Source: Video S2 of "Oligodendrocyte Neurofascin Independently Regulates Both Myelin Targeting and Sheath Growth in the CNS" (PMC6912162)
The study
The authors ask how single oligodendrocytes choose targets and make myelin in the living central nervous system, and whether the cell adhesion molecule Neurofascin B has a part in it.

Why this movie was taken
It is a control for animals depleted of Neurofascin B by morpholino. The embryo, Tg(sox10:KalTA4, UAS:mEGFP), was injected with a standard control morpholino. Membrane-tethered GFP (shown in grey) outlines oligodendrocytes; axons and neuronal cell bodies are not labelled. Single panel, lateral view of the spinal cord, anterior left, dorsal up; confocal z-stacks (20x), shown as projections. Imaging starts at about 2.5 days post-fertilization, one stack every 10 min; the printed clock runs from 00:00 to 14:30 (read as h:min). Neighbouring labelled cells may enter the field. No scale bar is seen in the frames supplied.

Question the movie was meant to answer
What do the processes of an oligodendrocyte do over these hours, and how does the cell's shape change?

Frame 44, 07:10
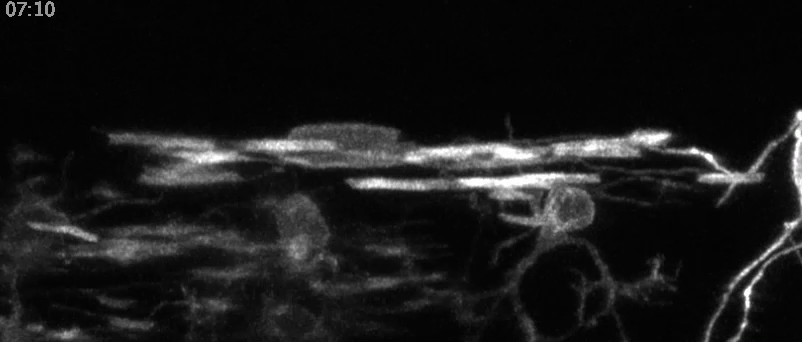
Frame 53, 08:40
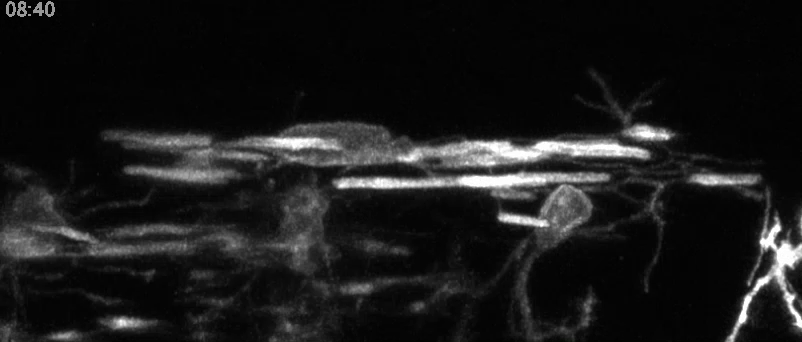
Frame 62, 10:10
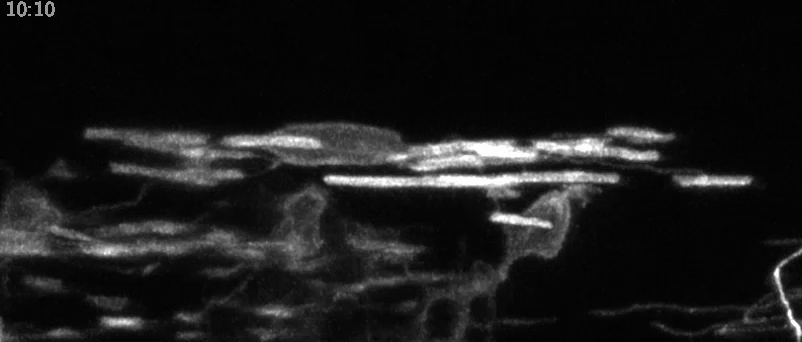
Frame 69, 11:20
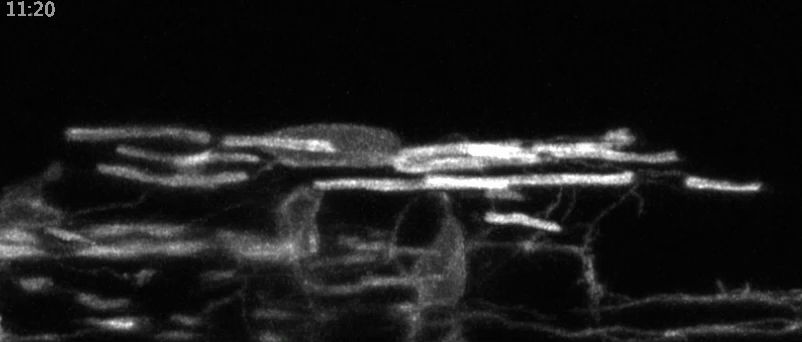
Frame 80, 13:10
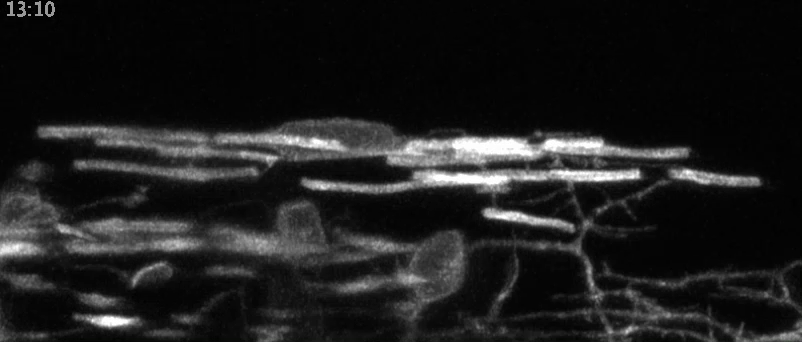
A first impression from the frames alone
One segment collapses as the adjacent sibling starts to extend. Seen: the posterior end of the ventral sibling changes little from about 08:10 to 09:50, while the dorsal spindle stays long. From about 10:10-10:20 the spindle's posterior end pulls back, leaving a knob by about 11:00, while the sibling's end advances past it and keeps advancing to 14:30. The notes report the failed spindle but not the matched timing. Inference: membrane may be reallocated between siblings, or the growing segment may displace the other along one axon. Chance overlap remains possible with one event.

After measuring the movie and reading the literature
Sheath loss beside growth: close, not a swap
In one fish oligodendrocyte a short sheath disappears while the sheath beside it lengthens, but that neighbour and one other sheath of the same cell had already begun growing about 35 to 55 minutes earlier, so the loss did not start the growth.

First, what could not be tested: cause. That needs labelled axons, 3D stacks, many cells and sheath ablation. What follows is one event in one cell.

A myelinating oligodendrocyte first makes many short sheaths, then lengthens some and withdraws others. The first reader saw a short dorsal sheath collapse just as the sheath beneath it began to lengthen, and suggested that membrane was handed over or that one displaced the other.

Both events are real. After registering to the soma, the spindle's posterior end holds still to f62 (10:10), draws back to a knob by f69, and is gone by f78. The sibling's end, stalled for hours, advances from about 650 to 699 px.

The stated order is wrong. Sibling growth breaks at f59 and spindle retraction at f62.5, a lead of 35 minutes (bootstrap 15 to 55; sibling first in 99.5% of draws). The reader named earlier growth as a refutation. A separate ventral sheath restarts earlier still, leading by 55 minutes. Of seven other ends tried, these two are clear, three are weak and two failed. The two sheaths lie side by side, not end to end, which argues against displacement.

Some evidence goes the other way. Frame-to-frame changes of the two ends are anticorrelated (r = -0.54, p = 0.035), at zero lag only, and not between spindle and ventral bar. But both ends also follow the registration shift between frames; removing it leaves r = -0.30, and the fast phase alone is not significant. Weak coupling is not excluded.

A different local event was found: fine exploratory processes, one touching the spindle's tip, vanish between f60 and f61. They may matter for the spindle, but both growing ends start before they leave.

In one of five other movies (wild-type mmc2) a small sheath and part of a second shrink from about f310, and two stalled ends change slope at f312-317; one lies about 200 px from the small sheath but only about 100 px from the second, so it is not clearly remote. Another end grows steadily throughout. These breaks were picked after the event.

The paper already says that processes of one cell grow and retract at the same time and counts retractions. It shows this cell only to 4 h. No sibling timing was found there or in mmc13, nor in the passages read of PMC10198724, the nearest other paper opened. What is left as new is the order in one event. The finding is best read as ordinary overlapping remodelling.

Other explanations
1. Membrane reallocated from spindle to sibling, about 6%. For: overlapping fast phases; zero-lag r = -0.54. Against: growth starts first; the ventral bar restarts too; r falls to -0.30 after removing the registration shift; over f61-69 the spindle loses about 53k of signal and the sibling's new part gains about 23k, though projected, partly saturated signal is not a membrane budget. Deciding test, ablation of a sheath, cannot be run.
2. Displacement along a shared axon, about 5%. Against: the two lie side by side on tracks about 20 px apart and overlap in x before and during the switch, not end to end. Axons are unlabelled and depth is lost, so not excluded.
3. Release by withdrawal of fine exploratory processes touching the spindle tip, about 10%. For: they vanish in one step, f60 to f61, as a neighbouring cell body leaves. Against: sibling and ventral bar start before this; the sibling was stalled before this haze appeared at about f46; their owner is unproven.
4. Cell-wide switch joining pruning with renewed growth, about 8%. For: 2 of 7 ends clearly restart within about 1 h before the loss; loose repeat in mmc2. Against: breaks were picked after the event, three fits are weak and two ends failed, with no chance rate for restarts; in mmc2 one end grows steadily throughout.
5. Drift or focus artefact for the events themselves, about 1%: net soma drift is small and ends move in opposite directions.

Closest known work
Nearest: PMC6912162 (source; passages, Figs 5-6, mmc1 and mmc13 opened). Same cell, same two behaviours at once. New here: only the measured order in one event, sibling growth first by 35 min.
PMC10198724 (passages opened): zebrafish spinal oligodendrocytes lose about 80-90% of ensheathments; a Rab5 mutant that disrupts membrane recycling raises loss in the later phase. Same: sheath loss during stabilization. Differs: no test, in the passages read, of whether a loss is followed by growth of an adjacent sibling.
PMC7523326 (abstract opening only, not opened): pruning, growth and stabilization by neuron subtype.
PMC9508103 (abstract opening only, not opened): VAMP2/3 exocytosis supplies myelin membrane; no transfer between sheaths mentioned.
PMC7618902 (abstract opening only, not opened): sheaths remodel after damage; a different setting.

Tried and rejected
Rate coupling of spindle and sibling: nominal p = 0.035 or 0.018, but zero-lag only, weakened to r = -0.30 by removing registration shift, and not significant in f60-69. Lag scan in a check: rejected because it included a step where the spindle tracker failed; redone in a check. Ventral bar value at f72 (a jump to 659 px) was replaced by the mean of its neighbours for the correlations. Sibling break at threshold 110: failed. Left upper and small ventral ends: tracking failed. Spindle anterior end after f75: unstable. Intensity budget: rejected for saturation, overlap and projection. mmc9 as a pair: noisy, gradual. mmc2 upperL break (f300, scatter 4.3 px) and smallL, smallR breaks (f329, f356): not relied on; smallR is a tracking failure. Literature searches: no direct match in titles and abstract openings.

